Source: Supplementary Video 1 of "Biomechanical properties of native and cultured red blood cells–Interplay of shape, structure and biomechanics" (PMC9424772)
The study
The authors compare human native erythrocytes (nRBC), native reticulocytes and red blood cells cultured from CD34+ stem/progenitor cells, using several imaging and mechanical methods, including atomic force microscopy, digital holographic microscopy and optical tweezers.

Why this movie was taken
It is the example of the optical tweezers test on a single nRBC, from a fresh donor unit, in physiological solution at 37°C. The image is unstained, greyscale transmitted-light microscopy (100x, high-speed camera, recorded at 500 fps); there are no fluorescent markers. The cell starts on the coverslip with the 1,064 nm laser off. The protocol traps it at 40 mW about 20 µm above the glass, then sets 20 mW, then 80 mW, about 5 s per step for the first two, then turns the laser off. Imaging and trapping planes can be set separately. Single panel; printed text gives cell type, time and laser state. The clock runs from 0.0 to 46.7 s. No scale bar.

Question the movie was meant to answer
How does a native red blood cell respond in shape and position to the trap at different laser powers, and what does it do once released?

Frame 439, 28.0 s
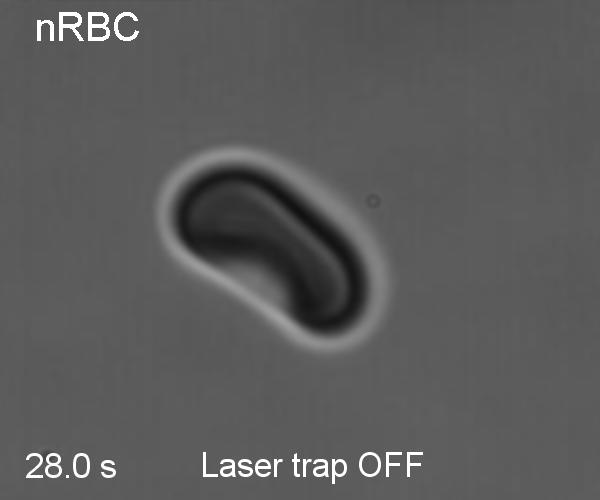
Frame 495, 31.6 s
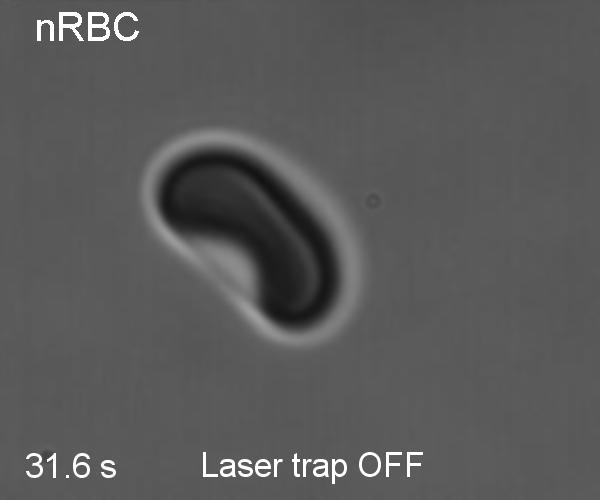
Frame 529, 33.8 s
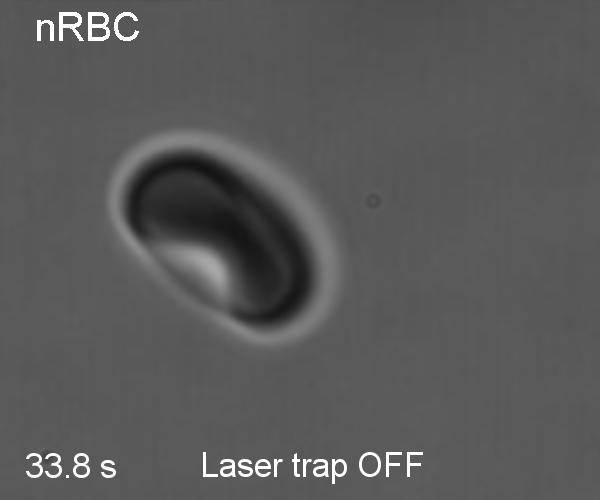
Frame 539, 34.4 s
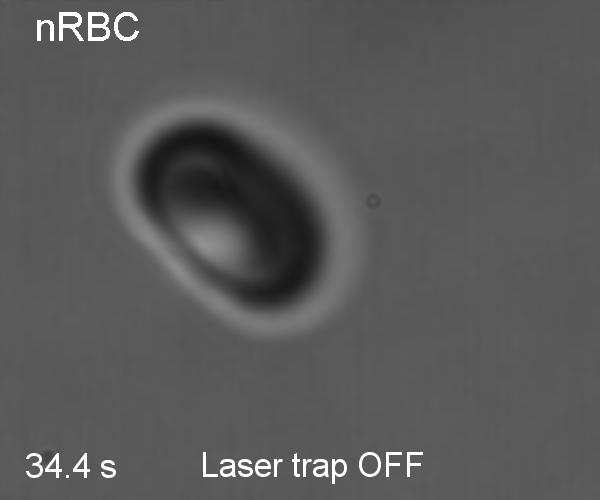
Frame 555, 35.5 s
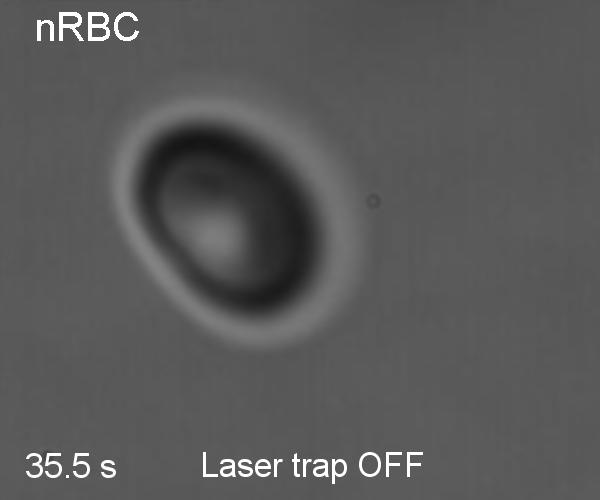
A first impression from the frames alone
The free cell's side view is too one-sided for a symmetric biconcave disc, so it is probably still, or normally, cup-shaped. Seen in frames: from about 28 to 33.8 s the cell is D- or bean-shaped. One flank is nearly straight and encloses a pale hollow, and the other is convex with at most a shallow waist. Established geometry: an ideal biconcave disc is centrosymmetric, so its outline and projected thickness should look the same after a 180-degree turn, at any tilt. Tilt alone therefore does not easily give a one-sided profile, although the notes favour tilt. Inference: the two faces probably have unequal concavity, as in a shallow stomatocyte-like cup, more than 4 s after the off label and over 6 s after unfolding began. A similar D-shaped profile at 6.9 s, just after capture, allows the cell to have been cupped before heavy loading. It could then be recovering its own native cup rather than carrying damage. Capture had already begun by 6.9 s, so that comparison is weak. Unequal defocus of a tilted rim is the main rival.

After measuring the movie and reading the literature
Freed red cell may keep a slight bend
After release from a laser trap, one red blood cell shows a lopsided bean-like side view; tilt and blur can produce much of that look in an ordinary disc, but fits to simulated images favour a slight leftover bend, with cause and permanence untested.

What could not be tested comes first. This is one cell, released once, with no other movie, no unloaded side view before trapping, and an unknown condenser aperture. The cause of any bend, and whether it is this cell's normal shape, are therefore open.

The one-sided view itself is real. From 4.7 to 10.5 s after laser-off, one flank holds a pale hollow 0.7-1.4 um deep and the other is flat rather than bulging. Turned half round, the dark body mismatches itself by 0.25-0.38 in 15 of 15 measured frames, against 0.01-0.04 when the cell lies face-on.

The first reader argued that a symmetric disc must look the same after a half turn. That fails in a microscope. An edge-on cell is about 7 um deep, so its near and far rims are focused differently. A simulated symmetric disc, tilted and out of focus, gives a one-sided hollow, a closing line and a dark far flank, with mismatches up to 0.41. The fitted tilt also rises from about 6 to 50 degrees as the hollow moves to the centre, as expected for a cell rolling flat.

A weaker form of the idea survives. A shallow cup of 0.5-1 um sag fits better than a symmetric disc in 10 of 10 fitted frames, by only 0.014-0.041 in correlation. To see whether wrong optics could fake this, I made 60 symmetric discs with randomised optics and fitted them the same way. None reached the smallest gain of the six real frames, with either of two model libraries; discs with a true 1 um sag did so in 24 and 30 of 30.

Several results went the other way. A first, poorly fitting library preferred no bend at frame 439. High-aperture models separate the shapes weakly or prefer no cup, though they fit worse. Wrong optics can move the fitted sag by half a micrometre. Frame 375 marginally prefers no bend, and after 36 s the models cannot be told apart. All models assume a round cell; the real one is lopsided.

A leftover bend is plausible: the cell had just been folded, and mean native recovery takes 9.8 s. That link is inference. The native-cup idea rests on the 6.9 s view, which is already inside capture.

The source paper plots recovery times but shows no still from this window. The nearest opened paper, PMC7998599, reports folding and return to a disc. What is left as new is one side profile and a small fitted bend, in one cell. Tomography after release would settle it.

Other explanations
(1) Symmetric disc, tilt and unequal rim focus only. For: reproduces the look; symmetric simulations reach a mismatch of 0.41; 3 of 288 match all three flank measures within hand-set limits; high-aperture fits do not exclude it. Against: 0 of 60 nulls reach the real gain. Likelihood 0.25. (2) The cell's own native shallow cup, already recovered. For: frame 109 also fits sag 1.0 (0.900 v 0.846). Against: that frame is inside capture, next to a face-on frame 107; authors list nRBC as biconcave. No test possible here. Likelihood 0.07. (3) Lasting damage. Against: ends face-on and near round, though face-on views cannot exclude a small bend. Likelihood 0.03.

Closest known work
Nearest: PMC7998599 (opened; its figures and videos not viewable), same group: nRBC buckle and fold in a single-beam trap (n = 22) and recover in about 5-7 s after release, with stills of a just-released and recovering cell. Same process; left as new is only the one-sided side profile and a fitted 0.5-1 um sag in one cell. PMC7140472 (opened): trapped RBC turns on its side, also called folding; no release profile in the passages read. PMC9222013 (opened): bright-field RBC shapes; stomatocyte grey profiles resemble discocytes face-on; untrapped cells. PMC6930264 (opened): theory of discocyte and stomatocyte stability. PMC9867239 and PMC13671685 (search openings only, not opened): simulated trapping of biconcave or deformed RBCs. The literature search covered open titles and abstracts only.

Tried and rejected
Half-turn mismatch as proof of a cup: rejected, symmetric simulations reach 0.41, although their median is 0.13. First library with thin cells and no absorption fitted poorly and split between models. One run returned nothing. Flank matching favours sag 0.5 or 1.0 (14 of 288 each; 3 for zero, 9 for 1.5, 1 for -0.5), but its limits were set by hand after seeing the data. Known-shape check: 3 of 3 right with matching optics, but 7 of 9 off by 0.5 um with wrong optics; this led to the larger null test. Decay of the bend: no trend can be given, since sag becomes indistinguishable from zero as tilt grows. Not modelled: fold-like bending about one line instead of a round cup, left-right imbalance, colour, coma.

